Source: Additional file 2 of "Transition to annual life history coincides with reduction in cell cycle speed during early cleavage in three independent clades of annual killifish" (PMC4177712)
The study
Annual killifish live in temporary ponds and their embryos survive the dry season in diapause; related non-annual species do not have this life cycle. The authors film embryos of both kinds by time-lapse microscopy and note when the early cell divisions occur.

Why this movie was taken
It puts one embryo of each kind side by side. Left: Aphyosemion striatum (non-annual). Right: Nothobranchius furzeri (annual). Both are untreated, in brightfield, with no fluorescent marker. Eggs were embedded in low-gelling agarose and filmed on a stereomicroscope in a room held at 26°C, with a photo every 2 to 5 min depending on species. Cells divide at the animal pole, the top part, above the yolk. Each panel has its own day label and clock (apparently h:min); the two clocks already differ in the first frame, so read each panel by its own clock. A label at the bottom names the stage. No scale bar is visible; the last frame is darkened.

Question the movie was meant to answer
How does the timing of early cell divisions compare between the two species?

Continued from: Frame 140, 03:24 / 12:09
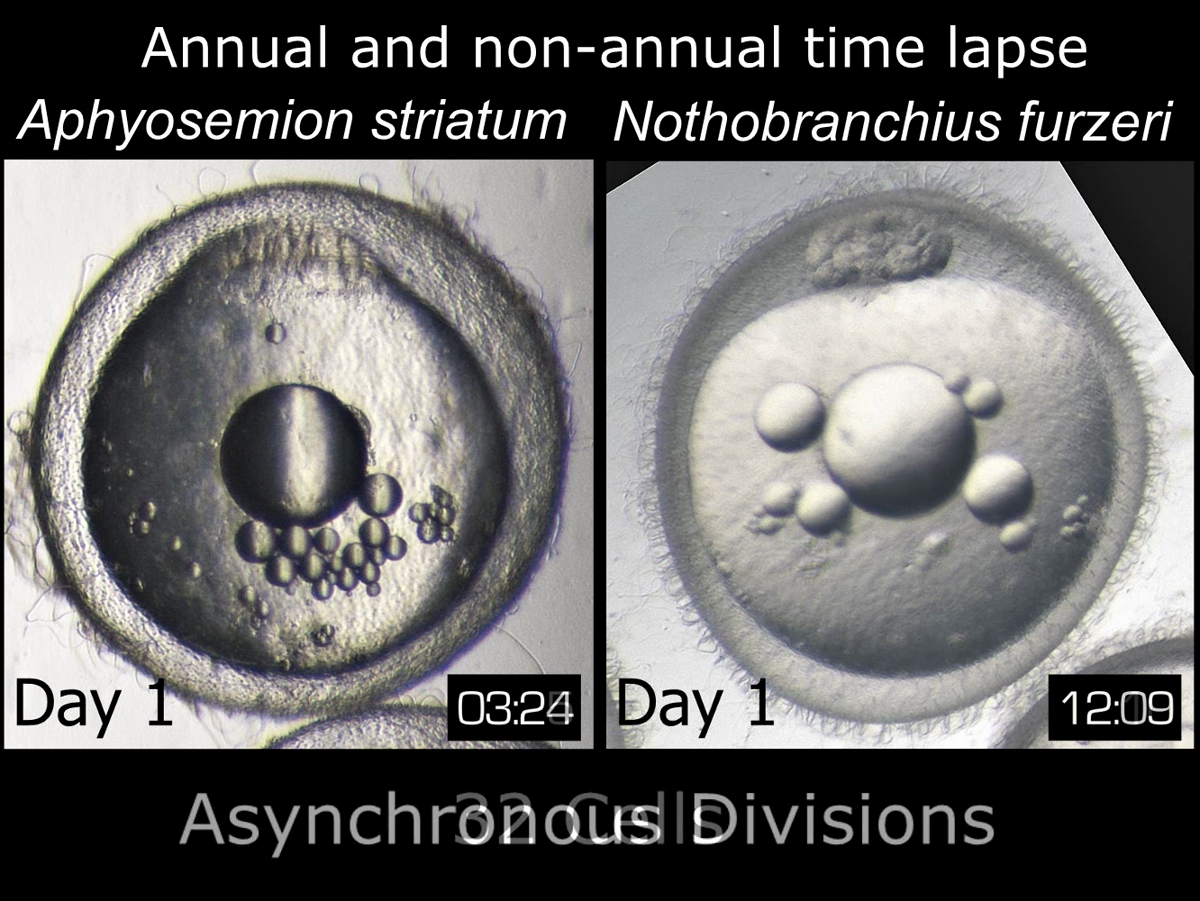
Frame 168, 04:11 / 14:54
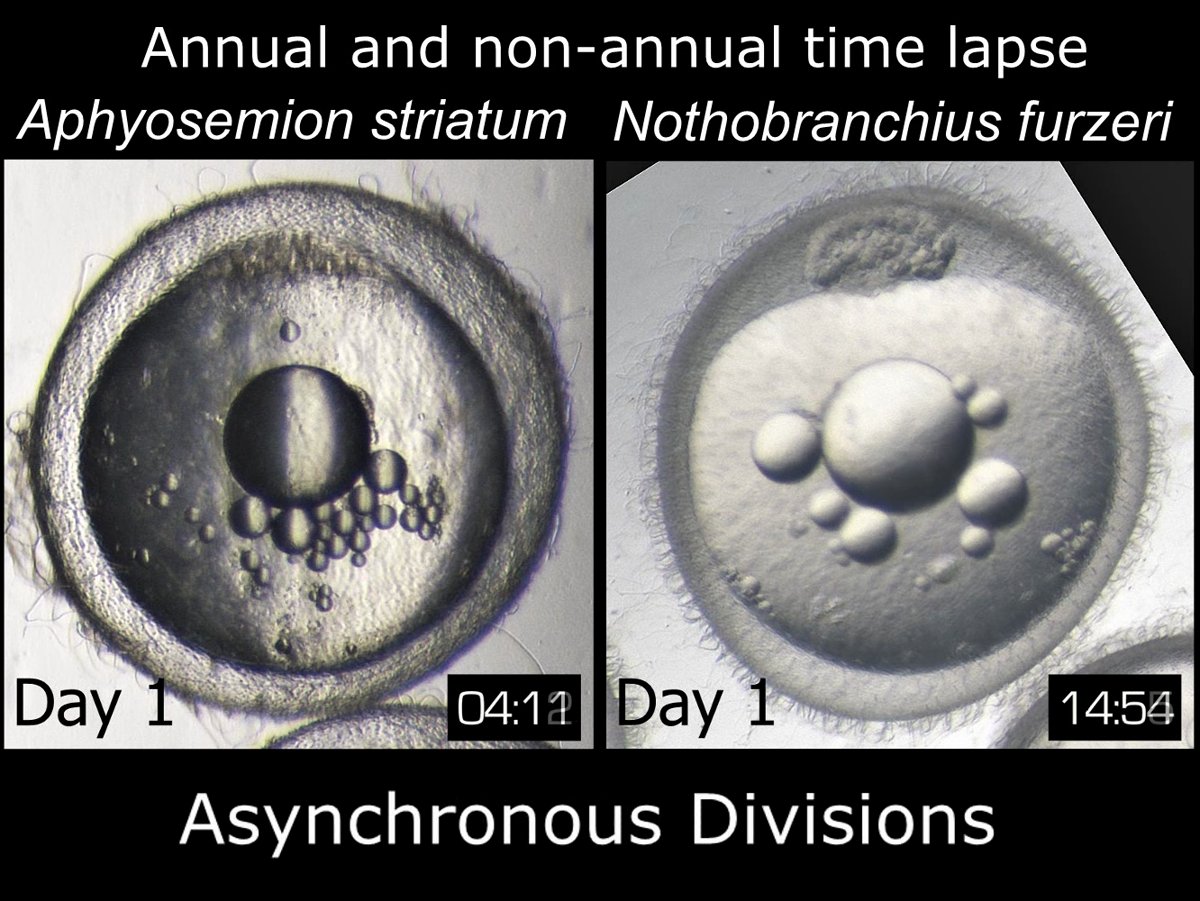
Both embryos keep subdividing their blastoderms without visible growth. In Nothobranchius the coarse cobble becomes a finer-grained cluster of similar overall size over 2 h 45 min, so blastomeres are probably smaller and more numerous. Cell outlines rearrange most strongly around 13:20 and 14:55, about 95 minutes apart, which fits continued slow rounds of division. The flanking lipid droplets drift back toward the vegetal side while the cap keeps its place, as buoyant lipid resettling after a tilt would do, and a small clump appears to have merged into one.

In Aphyosemion the yolk shoulders round by about 03:38, taper again around 03:48–04:02, then round by 04:11, while the droplets rise, sink and rise. With the rounding near 03:00, this gives a recurring cortical rhythm of about 40 minutes, the same as the interval between its visible cleavages. If cell cycles are indeed desynchronising, as labelled, the yolk's cortex may keep its own Cdk1-paced oscillation, or most cells may remain nearly in phase. Individual mitoses are not resolved, so asynchrony cannot be tested here.

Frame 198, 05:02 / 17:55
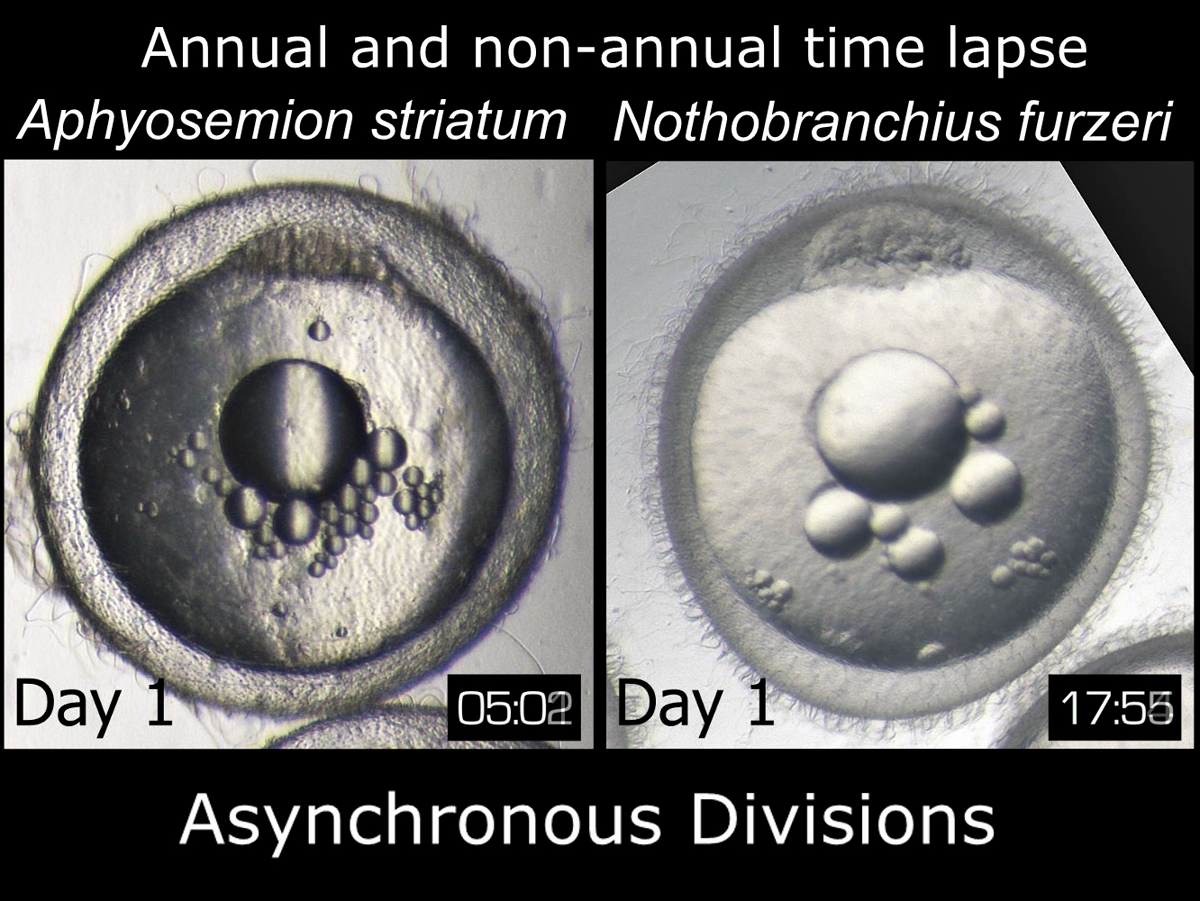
Both blastoderms probably keep cleaving without visible growth, now by packing ever smaller cells together. In Nothobranchius the coarse-creased cluster becomes a finer-grained, slightly broader mound over three hours. Its ragged underside, with a small notch next to the yolk at 15:25, settles into a smoother contact from about 16:25. More cells, and perhaps stronger adhesion to each other and to the yolk cortex, would do this, but I see no spreading over the yolk that would indicate epiboly.

The Aphyosemion blastoderm bulges modestly at 04:15–04:22, lies low again until about 04:45, then stands up as a distinct dome by 04:54–05:02. The large lipid droplet rises with both events, about 40 minutes apart, so the cortical rhythm seen through the early cleavages continues. The second dome is steeper than earlier bulges; stronger cell contractility or a more cohesive mound could explain that.

In Nothobranchius a small lipid droplet touching a larger one is gone by 15:54, probably through coalescence, and a flanking droplet slides beneath the largest. Synchrony still cannot be judged.

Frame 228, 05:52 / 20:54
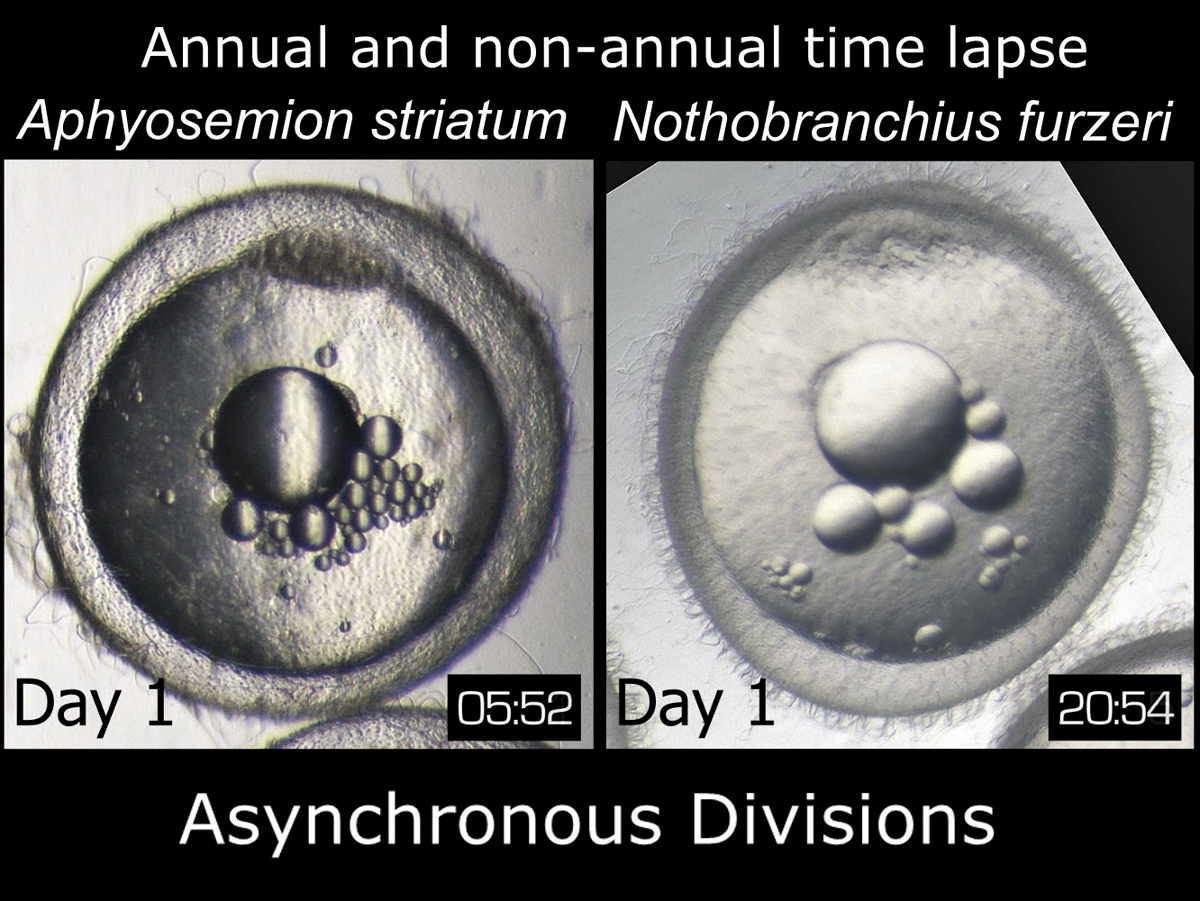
The Nothobranchius blastoderm changes most, settling from a steep, cobbled mound into a low, finely grained cap that nearly continues the yolk's curve. It flattens gradually through 18:24–19:54 and does not rebound by 20:54, while its sides slope outward and the yolk shoulders rise to meet them. In zebrafish, active expansion of the surface epithelium lowers blastoderm surface tension and starts its flattening and spreading over the yolk (PMC5364273); a similar change, plus stronger adhesion among smaller cells, may act here. The base looks broader, but its edge blends with the yolk and I cannot follow the margin, so this is not clear evidence of epiboly.

The Aphyosemion blastoderm instead reverses its shape: its dome sinks into a low lens by about 05:20–05:34, stands up narrower with a sharp step at one side by 05:44, then eases slightly. Recurring contractility therefore explains the earlier doming better than steady thickening. The two domes lie about 43 minutes apart, close to the roughly 40-minute spacing of the cleavages and yolk roundings since the second division. The rhythm now spans eight rounds, although brightfield cannot show that each one is a mitosis.

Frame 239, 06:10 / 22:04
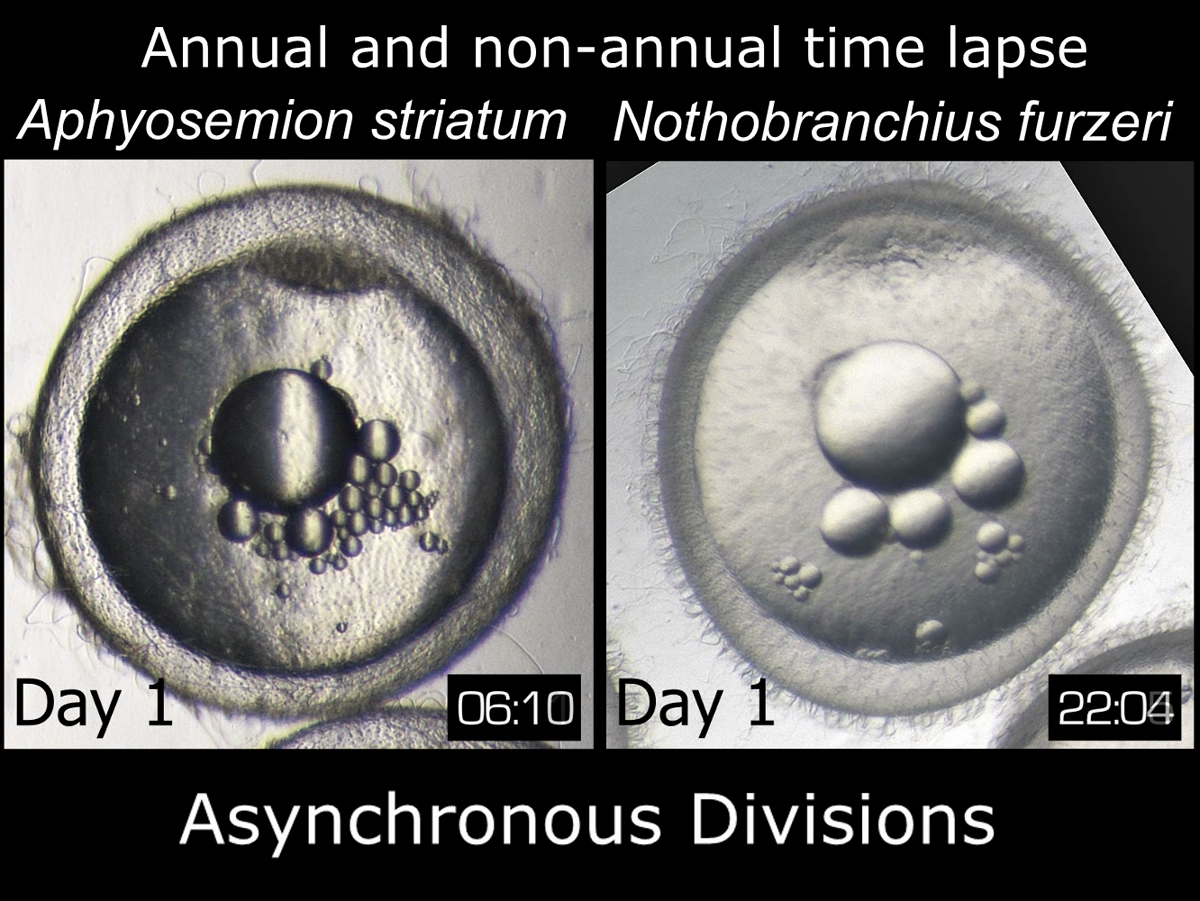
The Aphyosemion blastoderm sinks back into a low lens, so its contour keeps alternating. The narrow, coarsely beaded cap at 05:52 lowers gradually and by 06:10 is smooth on top, with its underside bowed into the yolk. Blastomeres that lose their rounded form and press together would smooth the surface, while tension in the yolk's cortex could push the whole mound inward; brightfield cannot separate these. If mitotic rounding caused the beading, its loss across the cap would suggest many cells still cycle nearly together despite the label, but no individual division is resolved.

The Nothobranchius blastoderm stays low and finely grained for another 70 minutes, supporting lasting flattening rather than a brief phase like that in Aphyosemion. I see no clear advance of cells over the yolk.

In its yolk, the small lipid droplet between two larger ones disappears between 21:49 and 22:04, leaving the pair side by side. It probably coalesced with one of them, since fluid lipid droplets merge to reduce surface area; this is no measure of developmental rate.

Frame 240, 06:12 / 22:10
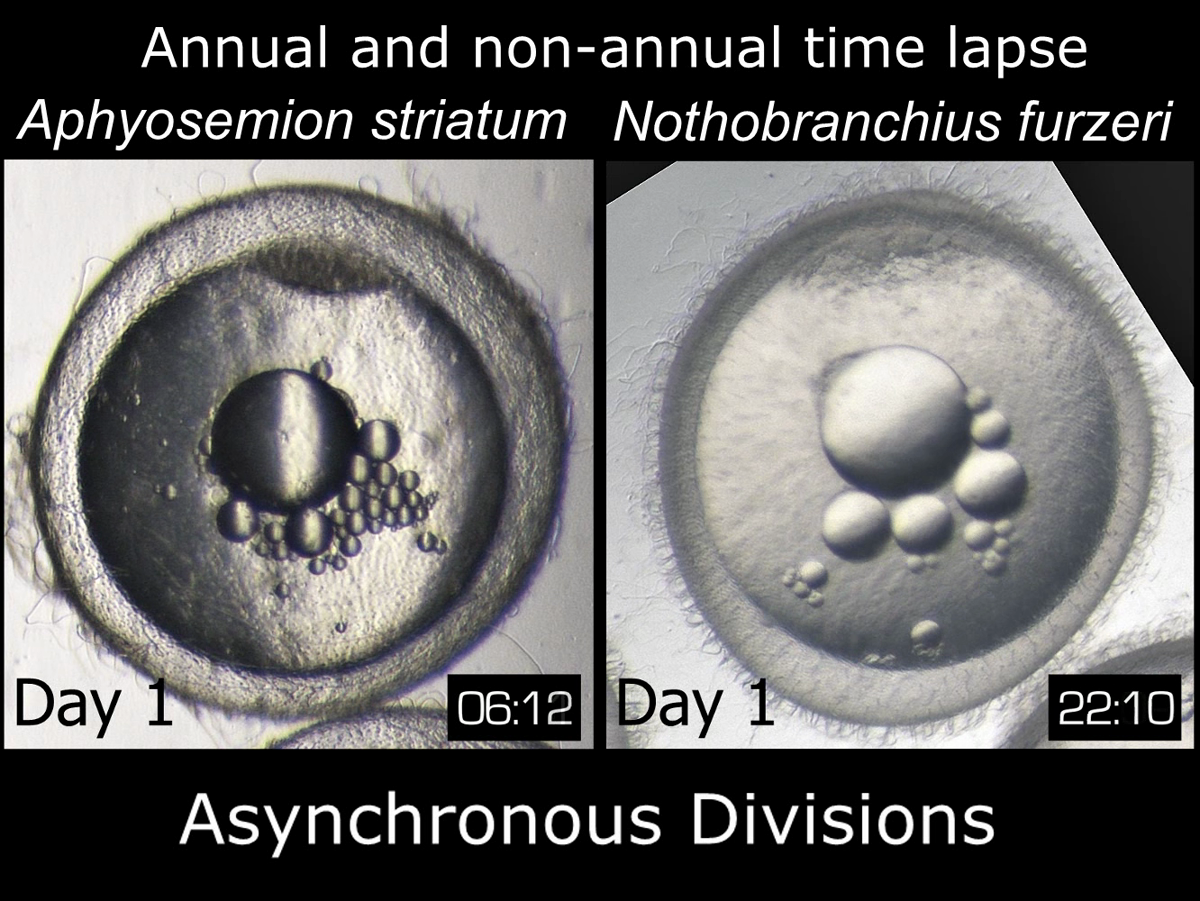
Neither embryo visibly advances in cleavage, as expected for two minutes in Aphyosemion and six in Nothobranchius. The Aphyosemion blastoderm keeps its smooth, low lens shape bowed into the yolk, so this relaxed-looking phase lasts beyond a single frame.

In Nothobranchius, the blastoderm loses its darkest creases and looks paler and more evenly grained, with cells seeming to reach slightly farther to the sides. At the same time the small lipid droplets in the vegetal half of the yolk move toward the animal pole relative to the largest droplet, and a second tiny droplet comes into view beside one under the pair. A slight tilt of the egg probably explains these shifts together, so I would not read the broader cap as epiboly or the finer texture as a new round of division.

In one vegetal droplet cluster, fewer, larger droplets are now visible, probably through coalescence, although the changed view could hide some.

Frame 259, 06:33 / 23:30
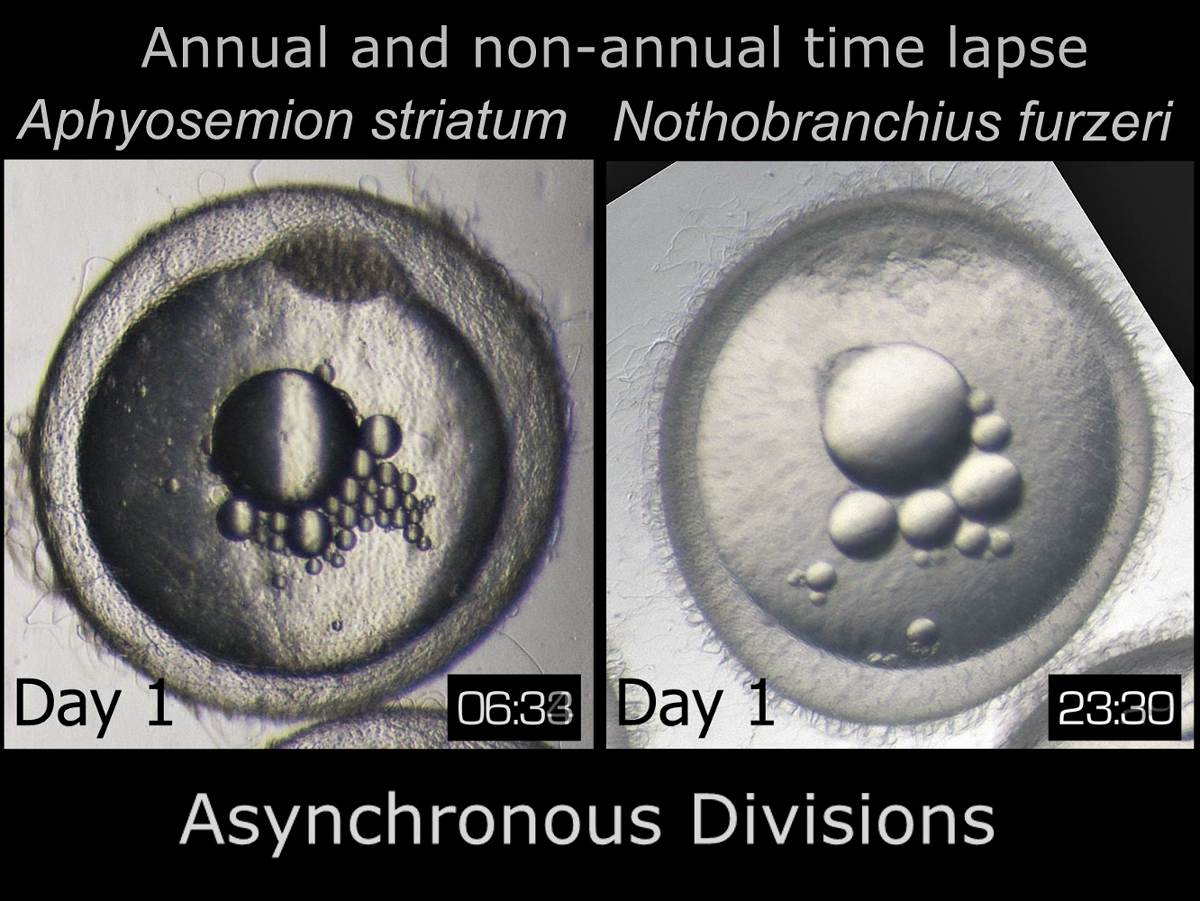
The Aphyosemion blastoderm re-domes: between about 06:22 and 06:27 its smooth lens narrows and thickens into a steep-sided mound of beaded cells, and it stays raised at 06:33. A narrower, taller shape suggests the same cells regrouping, perhaps as many round up for mitosis and loosen their contacts, though tension in the yolk cortex could also squeeze the mound. This is the ninth such event since the first furrow, and most followed the last by about 40 minutes; the latest intervals, nearer 45, hint at slight slowing. Many cells may still cycle nearly together, or the yolk cortex may keep the beat alone; unresolved mitoses leave this open.

The Nothobranchius blastoderm stays low and finely grained for 80 minutes, with no clear epiboly. Its small vegetal lipid droplets become fewer, probably by coalescence.

The film best supports slower early cleavage in the annual embryo, roughly two and a half times, both from the first to the second division and in the rounds that follow. Loss of synchrony cannot be measured here.

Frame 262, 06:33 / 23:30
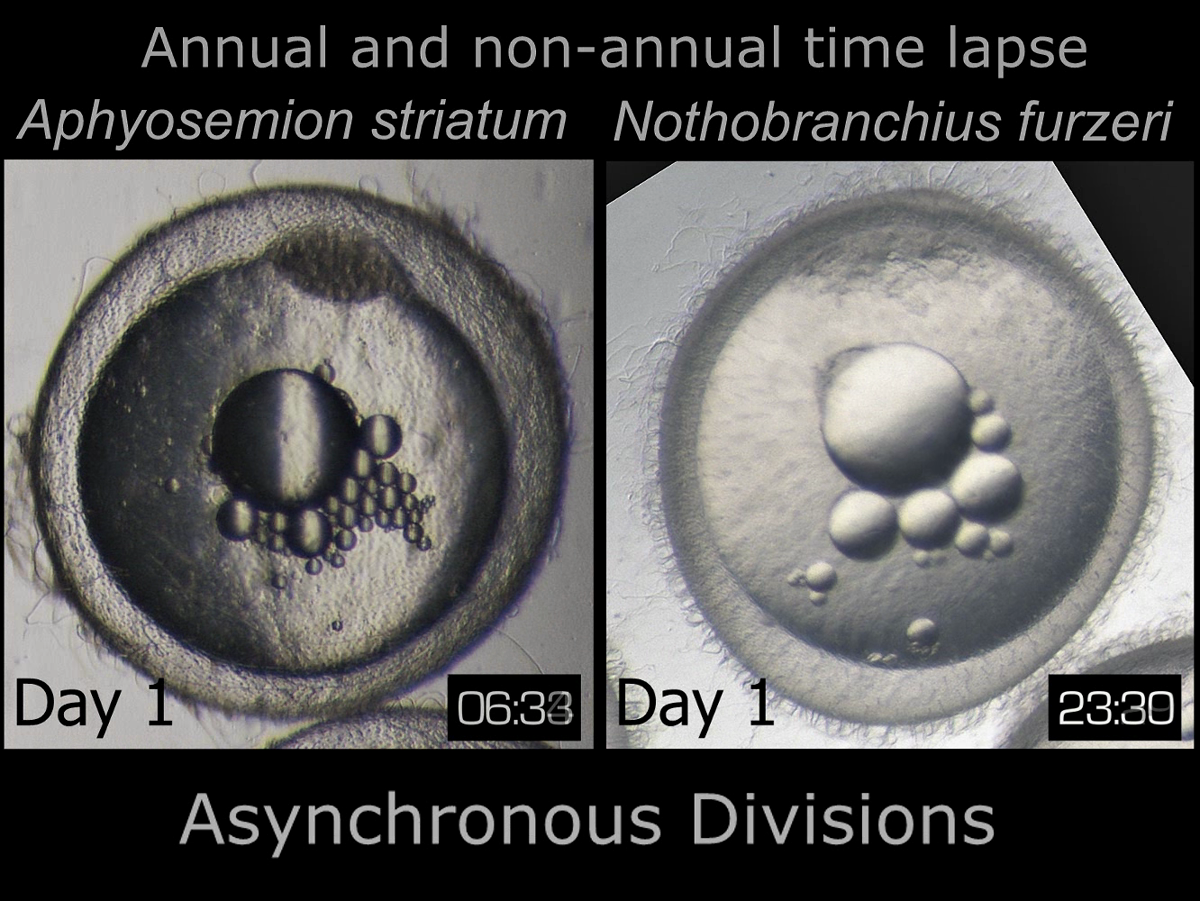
Neither embryo changes here: both clocks stand still while the movie fades out, so the darkening is an editing effect and not a change in the cells. The Aphyosemion blastoderm is still a raised, beaded mound and the Nothobranchius blastoderm a low, finely grained cap, with every lipid droplet in place. Because no developmental time passes, this stillness says nothing about how long the Aphyosemion dome lasts or whether division has paused.

The film therefore leaves both embryos as many-celled blastoderms on an undivided yolk, without visible epiboly, at 06:33 in the non-annual and 23:30 in the annual species. Their different contours mean these times cannot be treated as exactly matched stages. The slower annual rhythm rests on the first furrows and on the spacing of the shape changes that recur after them; its molecular cause, perhaps a slower maternal Cdk1 oscillator, remains untested here.

